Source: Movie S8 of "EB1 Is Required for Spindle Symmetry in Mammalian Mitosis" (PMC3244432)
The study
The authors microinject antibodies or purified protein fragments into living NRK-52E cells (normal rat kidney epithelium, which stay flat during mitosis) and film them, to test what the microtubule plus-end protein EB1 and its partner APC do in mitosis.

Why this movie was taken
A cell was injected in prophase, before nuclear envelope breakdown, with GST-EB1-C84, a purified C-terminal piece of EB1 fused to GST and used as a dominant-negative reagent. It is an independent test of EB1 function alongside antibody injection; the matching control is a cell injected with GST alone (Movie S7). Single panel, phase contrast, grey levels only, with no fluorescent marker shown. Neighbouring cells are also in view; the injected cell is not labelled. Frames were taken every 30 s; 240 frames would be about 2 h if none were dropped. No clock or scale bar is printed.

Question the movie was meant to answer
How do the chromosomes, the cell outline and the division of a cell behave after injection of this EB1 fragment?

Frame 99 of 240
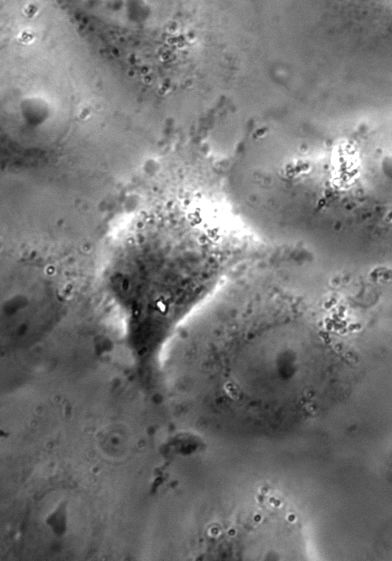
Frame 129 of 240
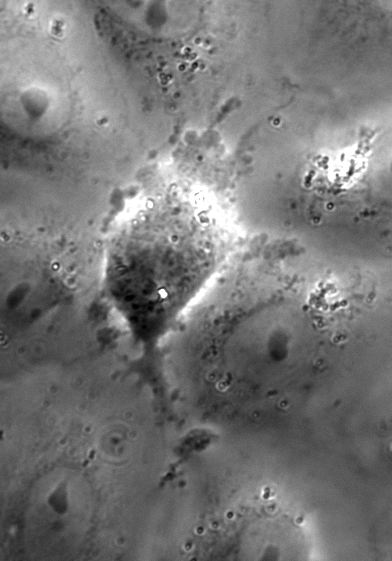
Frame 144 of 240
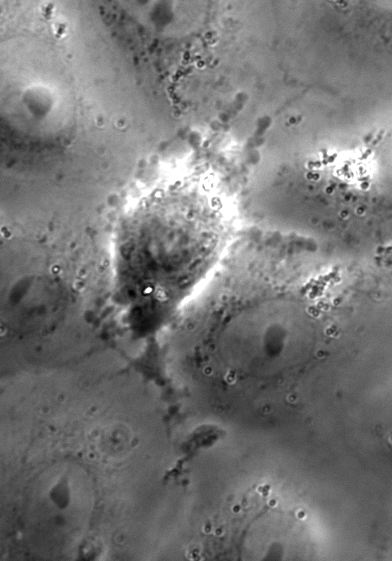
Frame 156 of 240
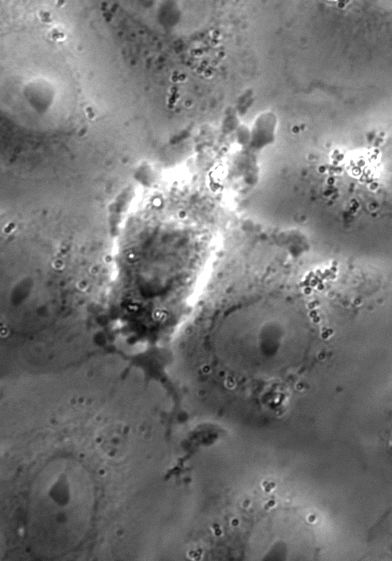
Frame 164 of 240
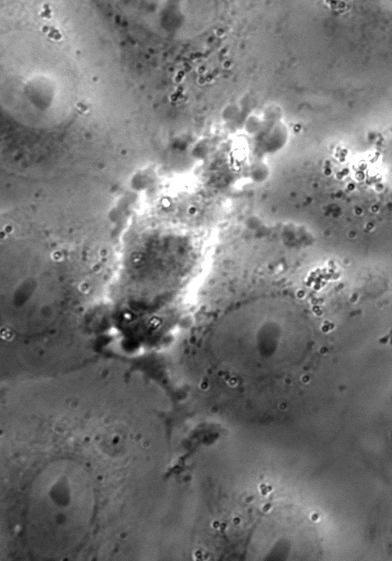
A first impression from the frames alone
Blebbing starts well before anaphase, is not confined to the poles, and surges in anaphase. Seen: rounded knobs appear on the upper margin from about frame 89, reshape within a minute, and multiply after the chromatin splits (frames 144-185). They line the shoulder and both ends. They fade at the tailward end first (about frame 189) and at the far lobe later (about frame 200). Known: mitotic blebs report cortical pressure and weak membrane-cortex attachment, and anaphase blebs usually concentrate at the poles. The notes report no blebs in the GST and control-antibody cells at this stage. Inference: interfering with EB1 may disturb microtubule-borne control of cortical contractility, for example RhoA activators or formin regulation. Injection stress remains possible in a single cell.

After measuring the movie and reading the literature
Early, widespread blebbing in an EB1-fragment-injected dividing cell
In the one cell filmed after injection of an EB1 fragment, small surface bubbles appear about half an hour before the chromosomes separate and increase afterwards, but the source paper already reports blebbing in all such cells without stage specificity, and in 60% of control cells injected with GST alone.

First, what cannot be tested: the cause. There is one film of a GST-EB1-C84 cell and one of a GST cell, in phase contrast, with no actin, myosin or Rho signal. Stage-resolved counts in many GST and C84 cells, and a rescue, would be needed.

What is seen, in 1 of 1 fragment-injected cell: rounded knobs form early. None is visible at frames 64-74. Faint streaks appear on a retracting upper arm at 76-80; knobs stand on the left shoulder by 82-92 and by the tail at 86-92. Chromatin parts at about 143-146, so blebbing leads anaphase by about 30 min. Flickering pixels on the shoulder rise from 0.04 to 0.40 while a neighbour's nucleus stays near zero; at anaphase the upper margin and tail reach 0.45-0.66. The tail smooths at about 204-211, later than the reader said. Many early knobs are beads on arms, tail and thin fibres.

What goes against a tidy story: flicker at the upper end stays high after knobs vanish, so it is not specific; the right arm gives no early signal at 88-98. A sharp change in bleb speed at anaphase is clear only in the tail, 1 of 4 regions. A blob counter failed. A neighbour of unknown status blebs in S2.

Early blebbing recurred in 1 of 3 other perturbed movies, the anti-APC cell S4, and in 0 of 2 anti-EB1 movies: S2 blebs from anaphase, S6 not in sampled frames. Controls: 0 of 2 in sampled frames, so rounding alone is not sufficient.

The reader's case leaned on that blank GST control, and the single film misleads. The paper states that 60% of GST cells blebbed, against all C84 cells, without stage specificity, and that GST itself may be responsible. Figure 12B shows this cell with knobs before separation. The Discussion already proposes EB1 acting through mDia or RhoGEF2 on contractility.

An EB1-specific role remains possible, since anti-EB1 antibody blebs more than control IgG, but from anaphase on, so it does not explain the early phase. Elsewhere, microtubule-delivered CLIP170 switches DIAPH1 off and permits polar blebs, and rounding stores surface in bleb-like protrusions, though little in retraction fibres. Neither was tested here.

Left as new is a timetable and position map for one cell. That is descriptive detail, and I score it low.

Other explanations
1. EB1, or a partner displaced from it, specifically controls cortical contractility through RhoA activators or formins, about 27%. For: 100% of C84 cells bleb; anti-EB1 IgG gives significantly more blebbing than control IgG. Against: anti-EB1 blebbing begins at anaphase while this begins 30 min earlier; 60% of GST cells bleb; no actin, myosin or Rho readout. The paper proposes this itself.
2. GST-protein response alone, with no part for EB1, about 17%. For: 60% of GST cells, and the authors concede it. Against: 100% in C84 cells. Control IgG gives 0%, so the act of injection alone is not enough.
3. Dying cell, under 1%: blebs subside and two daughters respread.
4. Imaging artefact or granules, under 1% as the whole cause: knob-free frames before 76, quiet control ROIs, no duplicate frames.

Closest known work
Nearest: PMC3244432 (source, opened): same cell, same blebbing, same lack of stage specificity, same mechanism proposed. Left as new: only the onset time and a map of positions in one cell.
PMC8065111 (opened, passages): control HeLa blebs are mostly at anaphase poles; DIAPH1 depletion increases blebbing in anaphase and loses the polar restriction; CLIP170 delivered by astral microtubules switches DIAPH1 off. Same: non-polar blebbing and microtubule-borne control. Differs: formin depletion, not EB1 inhibition.
PMC4807848 (opened, passages): rounding leaves excess surface stored as bleb-like protrusions; retraction fibres hold little (about 0.5-5%), which speaks against fibres as a main store. Differs: detached rounded cells, much smaller protrusions (mean radius 0.25 um).
PMC6395754 (not opened, search opening only): DIAPH1 phosphorylation keeps metaphase cortical tension. PMC7339229 (not opened, search opening only): GEF-H1/Rho/ROCK blebbing after microtubule depolymerisation in endothelial cells.

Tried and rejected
Whole-frame flicker did not separate control from blebbing movies, because granules dominate; no cross-movie number is claimed, and absence in controls rests on sampled frames by eye. Blob counting could not tell knobs from granules. Duplicated frames, jumps and saturation rejected as causes. Cell death rejected. A clean two-speed switch at anaphase was weakened: clear in 1 of 4 regions. A compact neighbour in S2 also blebs from about frames 16-40, before the filmed cell's anaphase; its injection and cell-cycle state are unknown. If uninjected, it would speak against blebbing being due to injected reagent.

